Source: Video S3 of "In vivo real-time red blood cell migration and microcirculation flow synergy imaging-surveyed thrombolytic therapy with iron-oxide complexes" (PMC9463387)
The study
The authors chemically induce thrombosis in a leg vessel of living, isoflurane-anaesthetised ICR mice and image blood flow with label-free capillary microscopy (CM) and, over a wider field, laser speckle imaging. Other groups receive clot-dissolving drugs.

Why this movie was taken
It belongs to the thrombosis series without drug, and is labelled 1 hour after applying ferric chloride. A filter-paper strip soaked in 20% ferric chloride was wrapped around the exposed vessel for 3–5 min, then removed. This is a single-panel greyscale CM view with no dye or label: 420 nm LED light and crossed polarisers give contrast from light absorption by red blood cells, so blood should look darker. The camera is stated to run at 60 frames per second with 11x magnification; whether the file plays in real time is not stated. No clock or scale bar is visible. The paper does not name the individual structures or bright spots in this view.

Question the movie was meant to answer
Is there any movement of red blood cells in the imaged tissue at this time point, and if so, where and how?

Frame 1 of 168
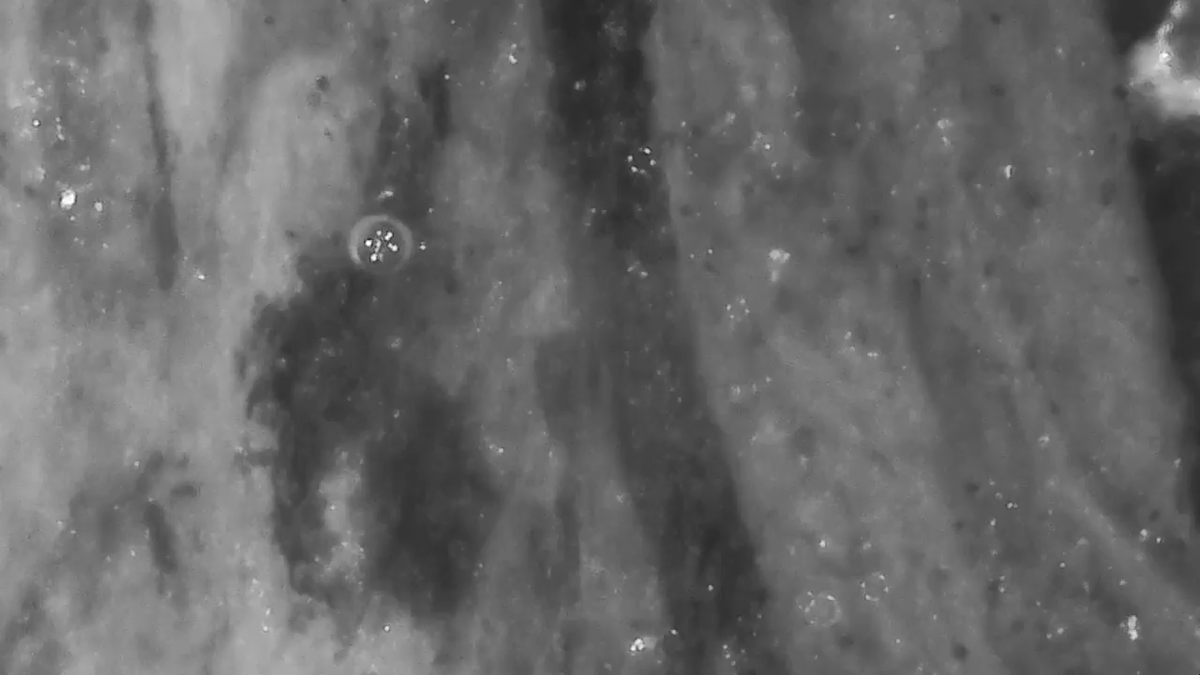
The tissue here is the exposed leg of a living mouse: a vessel and its smaller branches lying over muscle and connective tissue. Haemoglobin absorbs 420 nm light strongly, so packed red cells should show as dark columns and a lone red cell as a small dark dot. In a healthy vessel, pressure drives those cells along a smooth endothelium that keeps platelets and coagulation inactive. Ferric chloride breaks that barrier. In other work, oxidative injury strips the endothelium, red-cell lysis appears to be needed for this, and platelet aggregation then occludes the vessel (PMC4116643). The movie asks whether any red cells still move an hour later.

A long dark band running the length of the field is probably the main blood-filled vessel. Its darkness is uneven, with a paler stretch midway, which could mean fewer red cells there, a platelet- and fibrin-rich clot, or overlying tissue. Beside it lies a broad, ragged dark patch without a vessel's parallel walls, perhaps leaked or clotted blood, although iron-stained tissue would also absorb light. Short dark streaks nearby may be small vessels still holding red cells. Separate small dark bodies, about an eighth of the main vessel's width, lie over the pale tissue beside the patch and over the muscle; they could be free red cells or small clumps outside any vessel. One frame cannot separate stalled from moving cells, so flow remains open.

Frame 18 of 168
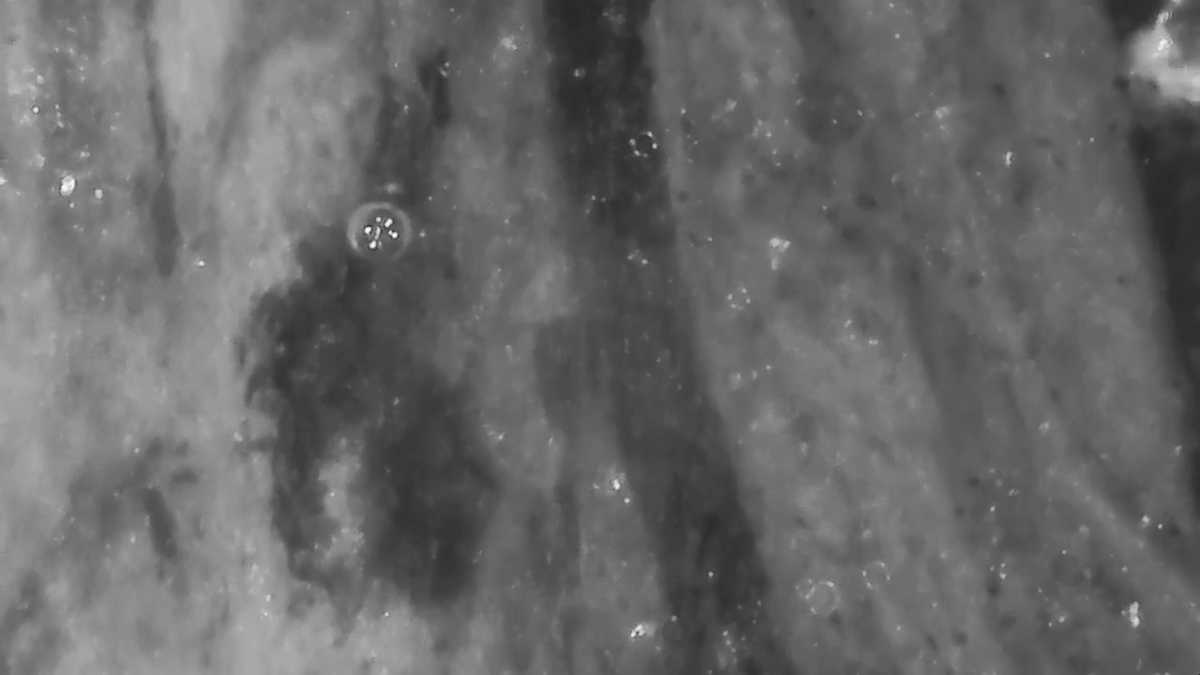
Single dark bodies the size expected of red cells, or small clumps of them, already move over the tissue outside the vessels, while the blood inside the vessels shows no progress. Several cross the pale tissue beside the ragged patch, darting within the first three frames and then hovering. Others over the far muscle fall behind as the tissue slides beneath them. They follow no dark column or wall, so they are probably suspended in fluid on or within the exposed tissue. Their darkness at 420 nm fits haemoglobin, though debris is possible. Similar bodies stream over the muscle in this study's recording made before ferric chloride, so the injury need not have released them.

The main band, the patch, the short streaks and the muscle shift together along the vessel, slowly at first and then in a small step at about frames 14–15. Flowing blood would move relative to its walls, so this shared shift probably comes from breathing, slight limb movement or the mount. In the band, no dark clump or pale gap advances past the wall. That is compatible with thrombotic stasis, but a uniformly packed column could flow without visible landmarks. The patch keeps its border, as fixed blood or stain would.

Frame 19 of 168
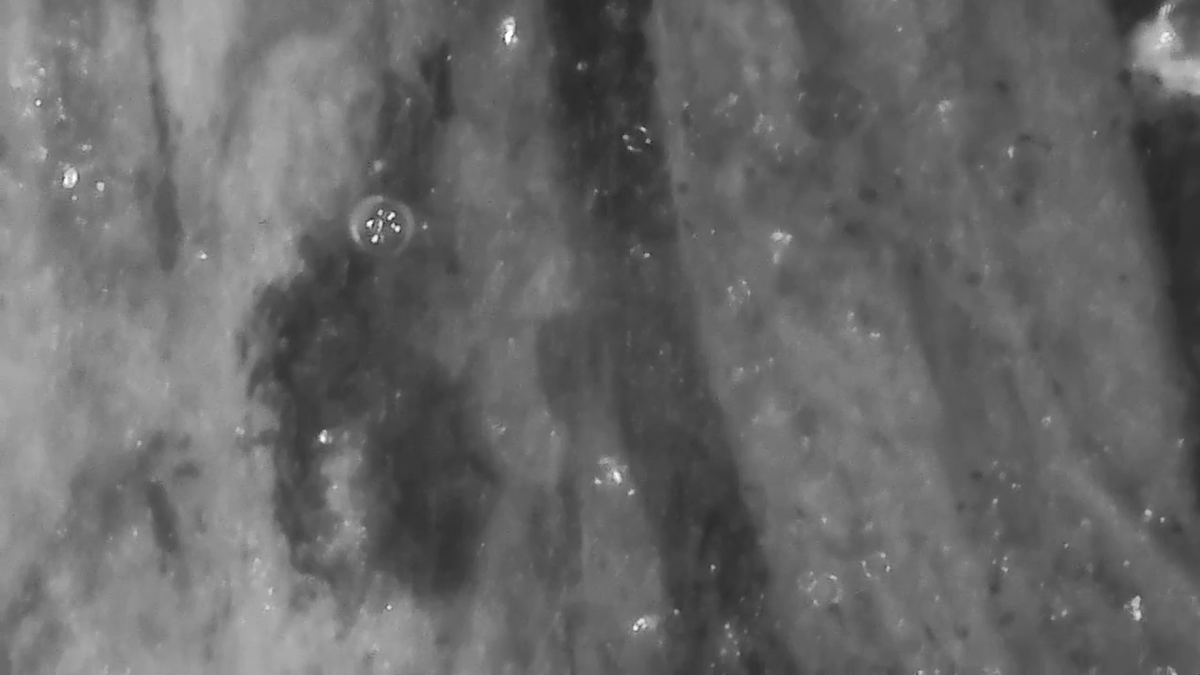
The retained blood again moves as part of the tissue, with no transport visible inside the vessels. In this single frame step the main dark band, the ragged patch and the short vessel-like streaks all shift by about the same small amount, mostly along the vessel's length, together with the muscle on both sides. Such a quick, uniform displacement fits a breath or a small limb movement carrying the whole leg; blood driven by pressure would slide past its vessel walls. Several of the small dark bodies over the far muscle lag behind this step, as loose cells in fluid over the tissue would.

The ragged patch keeps its border and the pale island within it, so its dark material still behaves as if fixed in the tissue, whether it is clot, leaked blood or iron-stained tissue. The spot that brightens at the island's edge is probably a glint from the wet surface as its angle changes. One frame step is too short to rule out slow flow, or flow in a uniformly packed column, so stasis remains likely but unproven.

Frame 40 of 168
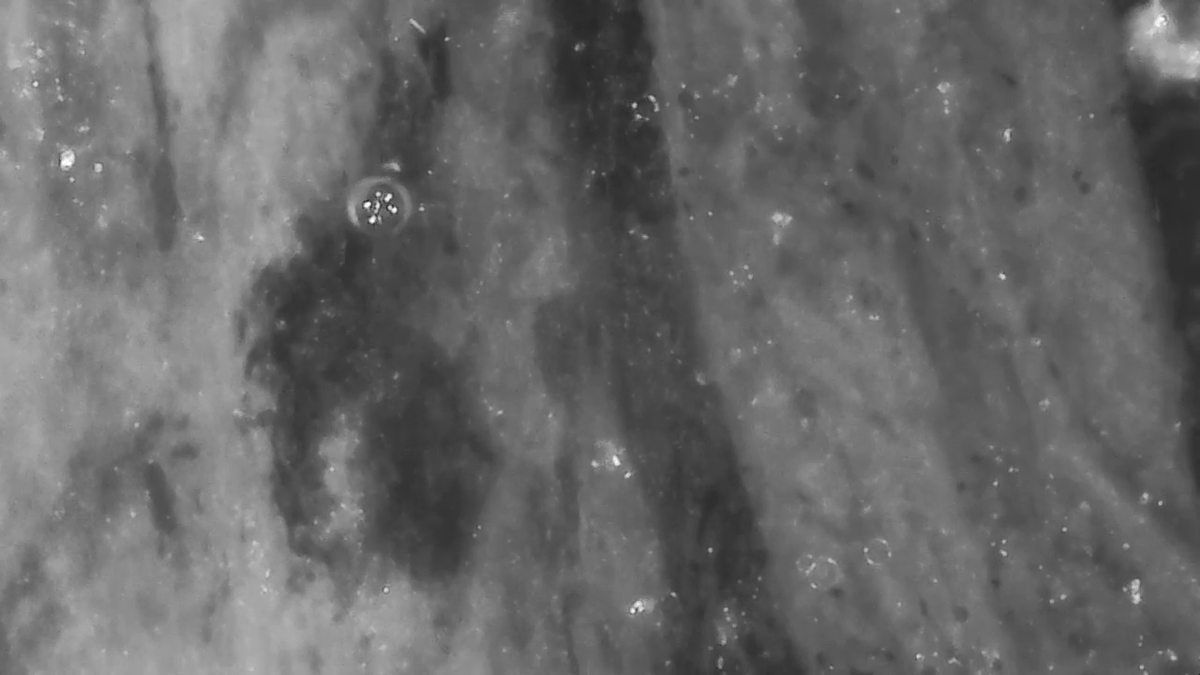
The free dark bodies, probably red cells or small clumps, keep moving outside the vessels while the vessel blood stays put. Over the pale tissue they run mostly toward the ragged patch, in pairs and singly, with a brief reversal around frames 26–29. Over the far muscle the neighbouring bodies drift the same way along the main vessel. Such shared movement over different tissues, with no vessel outline around it, fits cells carried by a film of fluid.

Inside the vessels nothing comparable happens. The short dark streaks beside the patch keep their lengths, blunt ends and gaps, so the red cells in them are probably trapped, although a vessel dipping out of focus could also look broken. In the main band, the darker and paler stretches hold their place relative to the muscle, but a uniform column could escape notice.

The tissue creeps further along the vessel, with a quicker step around frames 35–36. Because it does not swing back, gradual settling of the limb or mount, with small jerks, now fits better than the simple breath I suggested earlier. The free bodies move against this creep, so it does not carry them. The patch shows no sign of spreading or dissolving.

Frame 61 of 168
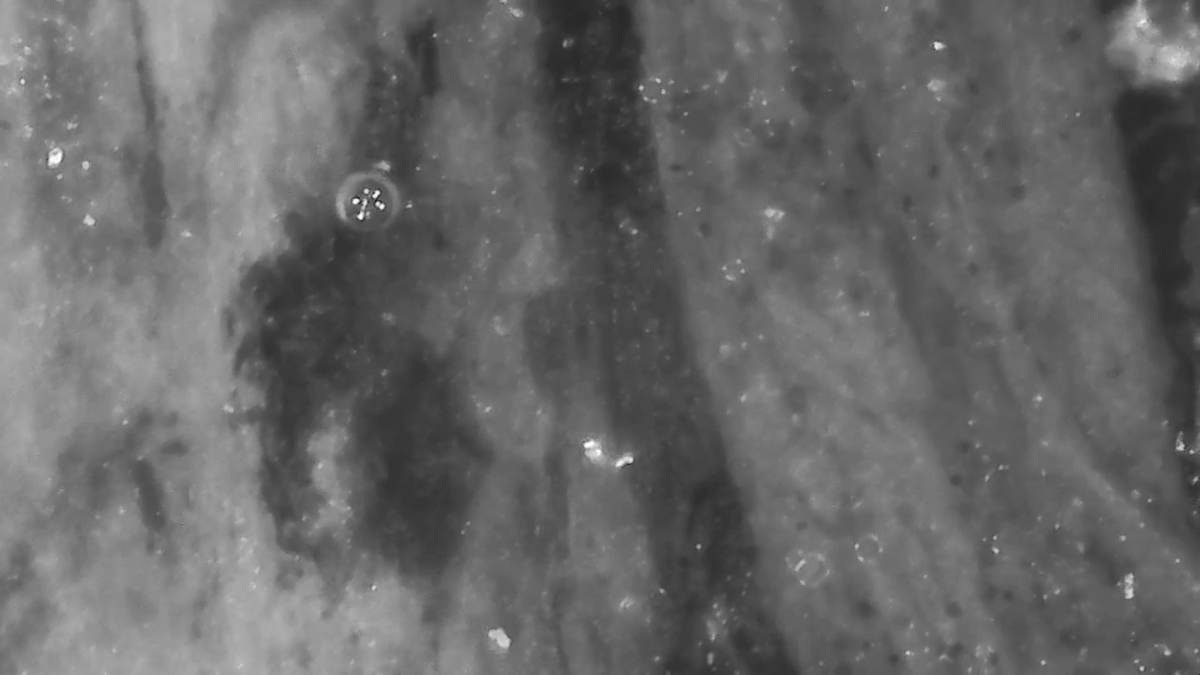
Loose dark bodies, probably red cells, travel over the tissue and then turn back, while the vessel blood moves only as part of the leg. Until about frame 52 they drift mainly toward the patch and along the far muscle; a close pair near the far muscle's edge speeds up to about a sixth of the main vessel's width per frame. From about frame 52 those over the pale tissue, and most over the muscle, reverse, although some at the far edge continue. A reversal shared across separate tissues fits fluid washing to and fro, not perfusion of one capillary.

The tissue makes one more small step along the vessel near frame 43, rests until about frame 52, then slides sideways, across the main vessel. The band, patch, streaks and muscle share this shift. Pressure-driven blood should run along the vessel's axis, so the limb is being moved. One-way settling, which I favoured earlier, does not explain this change of direction; breathing or a weak muscle contraction is possible again.

The paler stretch of the band stays beside the same muscle, and the small vessels' streaks keep their blunt ends, which fits trapped blood. The patch holds its border, so nothing suggests fresh bleeding or clot breakdown. Flow in a featureless packed column remains possible.

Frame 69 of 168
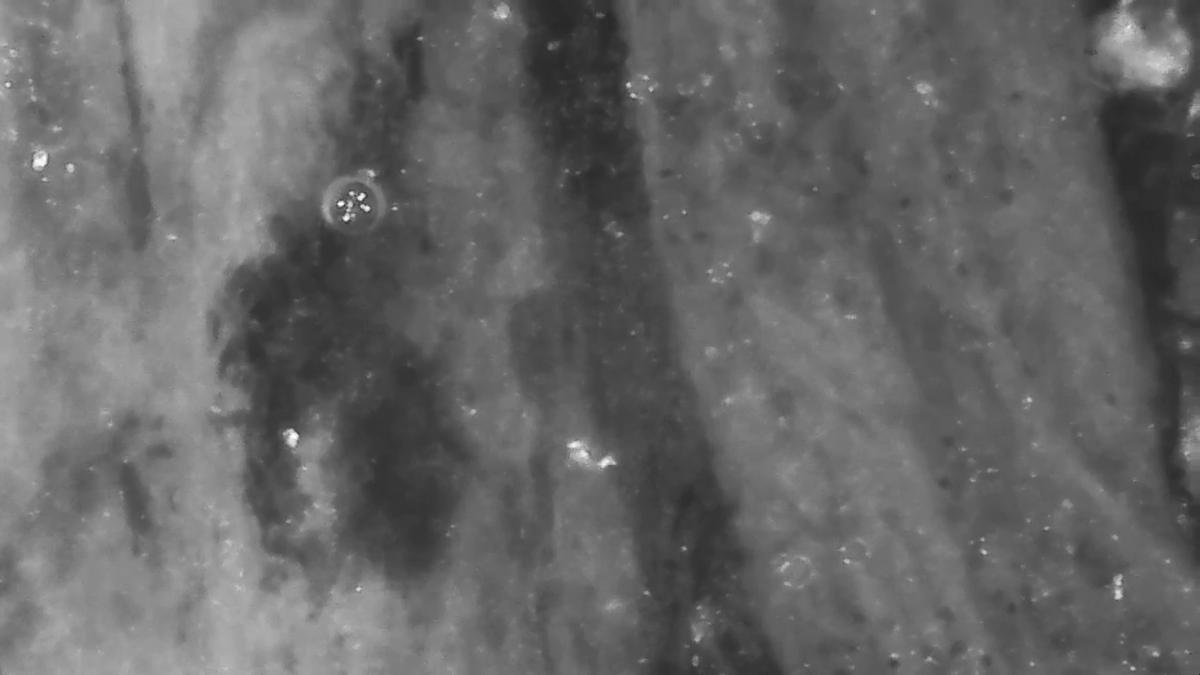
Free dark bodies, probably red cells or clumps, rush over the pale tissue toward the ragged patch in this interval, covering about a quarter of the main vessel's width per frame at their fastest, around frames 62–65. No blood inside the vessels moves with them. They smear at that speed and have no wall or dark column around them, so a current in fluid over or within the exposed tissue is the likeliest carrier.

The limb continues its sideways slide, in small steps at about frames 65–66 and again at 69, and carries the main band, the patch, the short streaks and the muscle on both sides by nearly the same amount. There is no return stroke yet, so breathing gains no support over limb movement or settling, although the interval may be too short to include one.

Relative to that tissue, the main band's darker and paler stretches keep their places, and the short streaks keep their blunt ends. This still fits blood held in place by thrombosis, but is not proof that a uniform column is stationary. The patch keeps its border and pale island. The point at the island's edge lights up in place, so it is probably a surface glint, not a migrating cell.

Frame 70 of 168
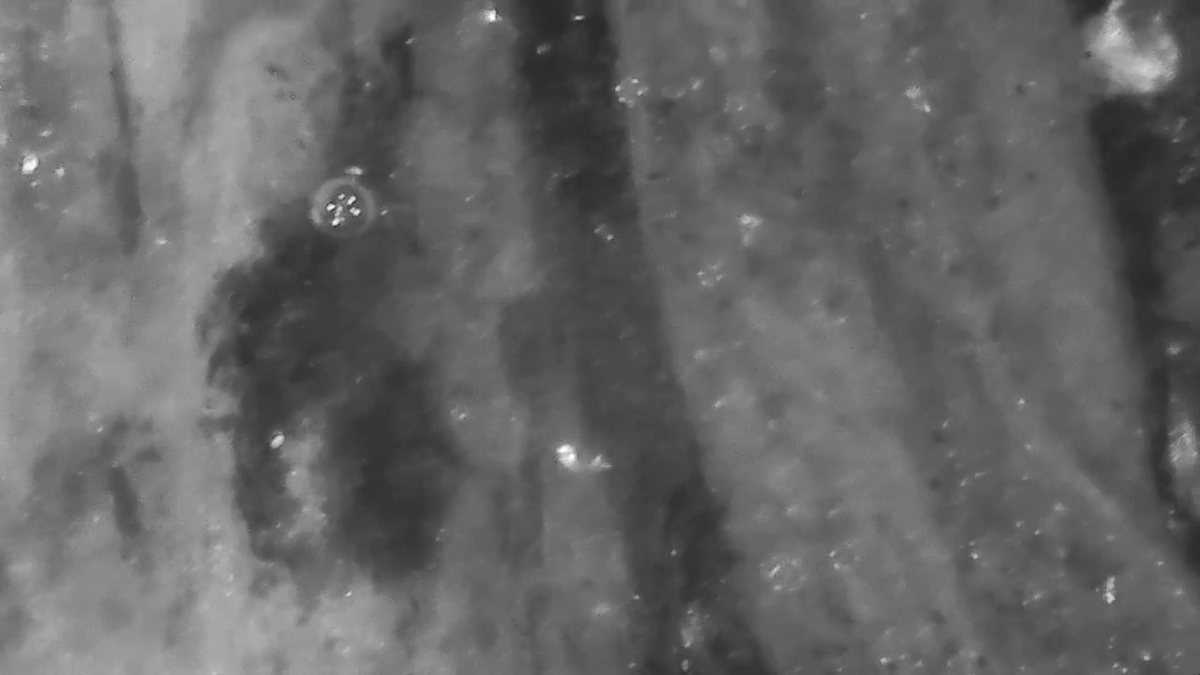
The limb jerks further sideways and the blood in the vessels goes with it, showing no movement of its own along them. The main band, the ragged patch, the short streaks and the muscle on both sides all shift in the same direction across the vessel, by about a tenth of the main vessel's width in one frame step. So the slide's steps are growing larger and more abrupt, as a muscle twitch or a slipping mount might produce. The patch side moves slightly more than the far muscle, which could reflect small tissue deformation or tilt.

The band's darker and paler stretches stay beside the same muscle, and the patch keeps its border and pale island, consistent with blood held in a thrombosed vessel and fixed stain or clot beside it. A few free dark bodies, probably red cells, stand out over the pale tissue, but one step is too short to follow them. Fine texture softens in this frame, so vanishing specks elsewhere say nothing about cell movement, and slow or featureless flow in the main vessel remains untested.

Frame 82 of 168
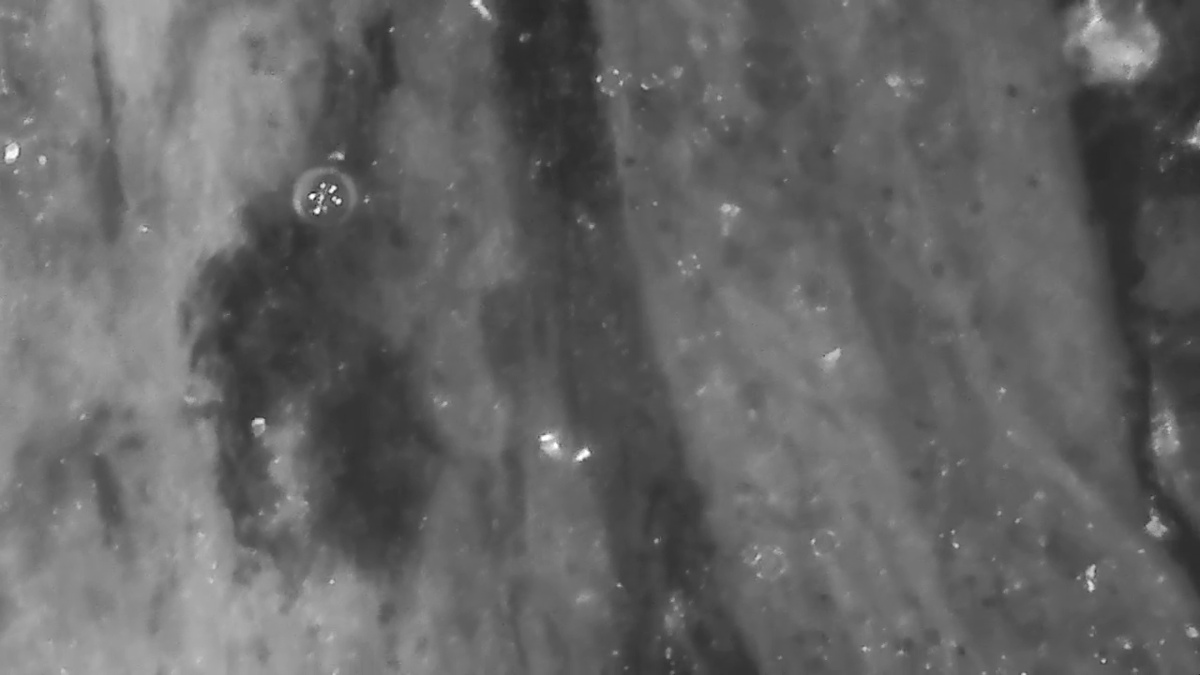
Free dark bodies, probably red cells, keep running over the pale tissue toward the ragged patch, in bursts at about frames 70–73 and 76–79, while the vessel blood only follows the leg. They cross no visible vessel and outpace the tissue, so fluid movement probably carries them; the limb's jerks may help drive it.

The leg now rocks along the vessel as well as across it. Its sideways slide finishes mostly by about frame 73. The muscle, main band, patch and streaks shift one way along the vessel, pause, and move back further the other way between about frames 77 and 81. Red cells driven by pressure should not share this reversal with the muscle on both sides. The reversal gives breathing or a weak muscle contraction somewhat more support than pure settling, although a single reversal does not establish a rhythm.

Allowing for that motion, the main band's darker and paler stretches stay beside the same muscle, and the short streaks keep their blunt ends, still consistent with trapped red cells. The patch keeps its border and pale island, so there is no sign of bleeding or dissolution. The point at the island's edge fades and returns in place, supporting a surface glint. Flow in a featureless column remains untested.

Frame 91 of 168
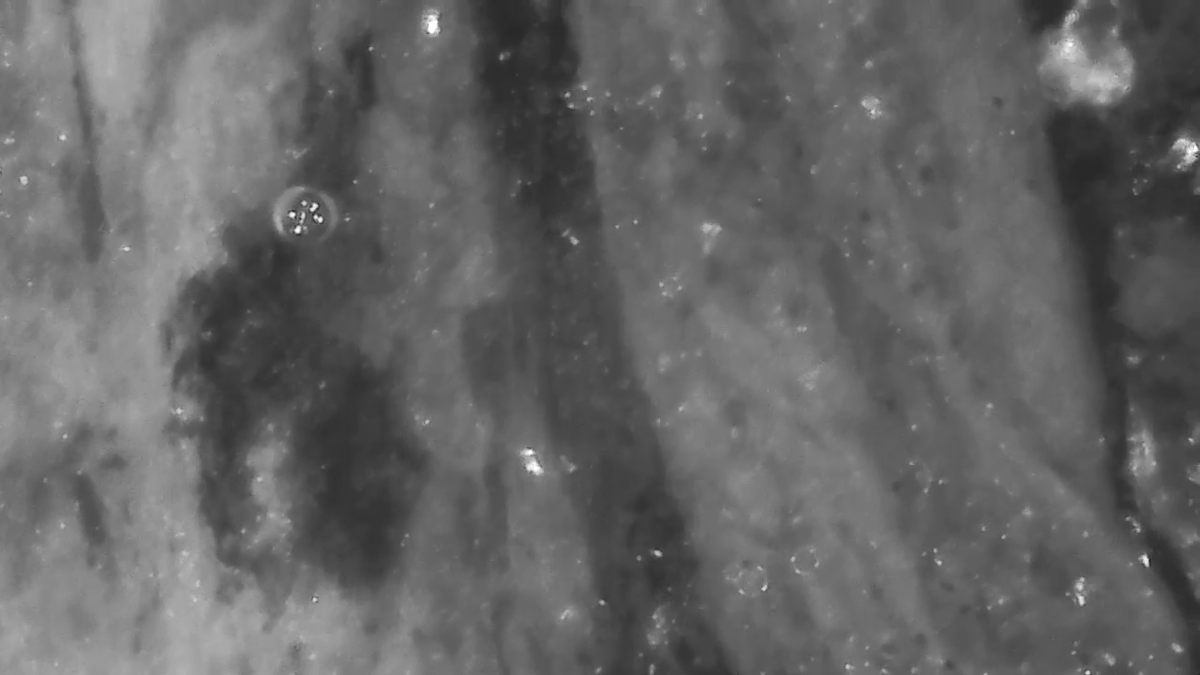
The leg makes another passive shift, in steps, with no transport visible inside the vessels, and the free dark bodies over it fail to keep up. The main band, patch, short streaks and surrounding muscle creep little until about frame 85, step obliquely by frame 87, pause, and step again by frame 91. This jerky, shared motion again suggests limb or mount movement, possibly with weak muscle contraction, and establishes no breathing rhythm.

Over the far muscle most of the small dark bodies lag the tissue, and near its far edge two pick up speed in the opposite direction along the main vessel from about frame 88. Bodies over the pale tissue also change position from frame to frame. They are probably free red cells or small clumps in fluid outside the vessels, because they are dark, similar in size and follow no dark column; debris is possible.

Against the tissue, the band's paler stretch keeps its place and the small streaks keep their gaps, so the vessel blood still behaves as though trapped. The patch keeps its shape, with no sign of bleeding or dissolution. Thrombotic stasis remains the best explanation, but flow in a featureless packed column is still possible.

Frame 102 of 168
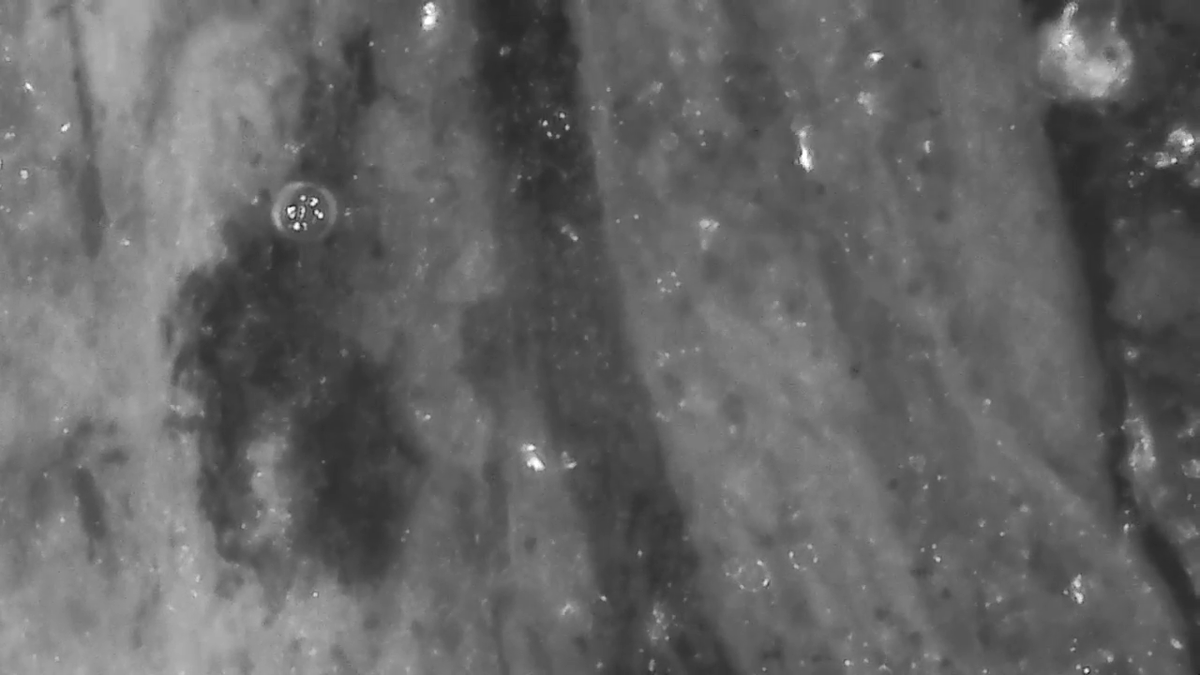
Free dark bodies, probably red cells, now drift away from the patch over the pale tissue and back along the far muscle, while the vessel blood stays fixed. A pair emerging beside the patch around frame 98 moves clear of it by frame 102, and bodies over the far muscle and beyond go the same way. The muscle makes only a small step along the vessel around frames 93–95 and then nearly rests, so limb motion does not produce this appearance. Its common direction over separate tissues fits fluid flowing back, not perfusion through vessels.

A ring-like cluster of bright points moves differently: it starts beside the main band's edge and slides obliquely onto the band, fastest early and barely moving after about frame 97. Because it crosses the vessel's border and runs against the dark bodies, it is probably a tiny bubble or droplet reflecting the lamp, rather than a blood cell.

Against the nearly still muscle, the band's paler stretch stays put, the small vessels' streaks keep their ends and gaps, and the patch keeps its border. With little limb movement to mask it, flow inside the vessels still does not appear, which modestly strengthens thrombotic stasis, though flow in a featureless column remains possible.

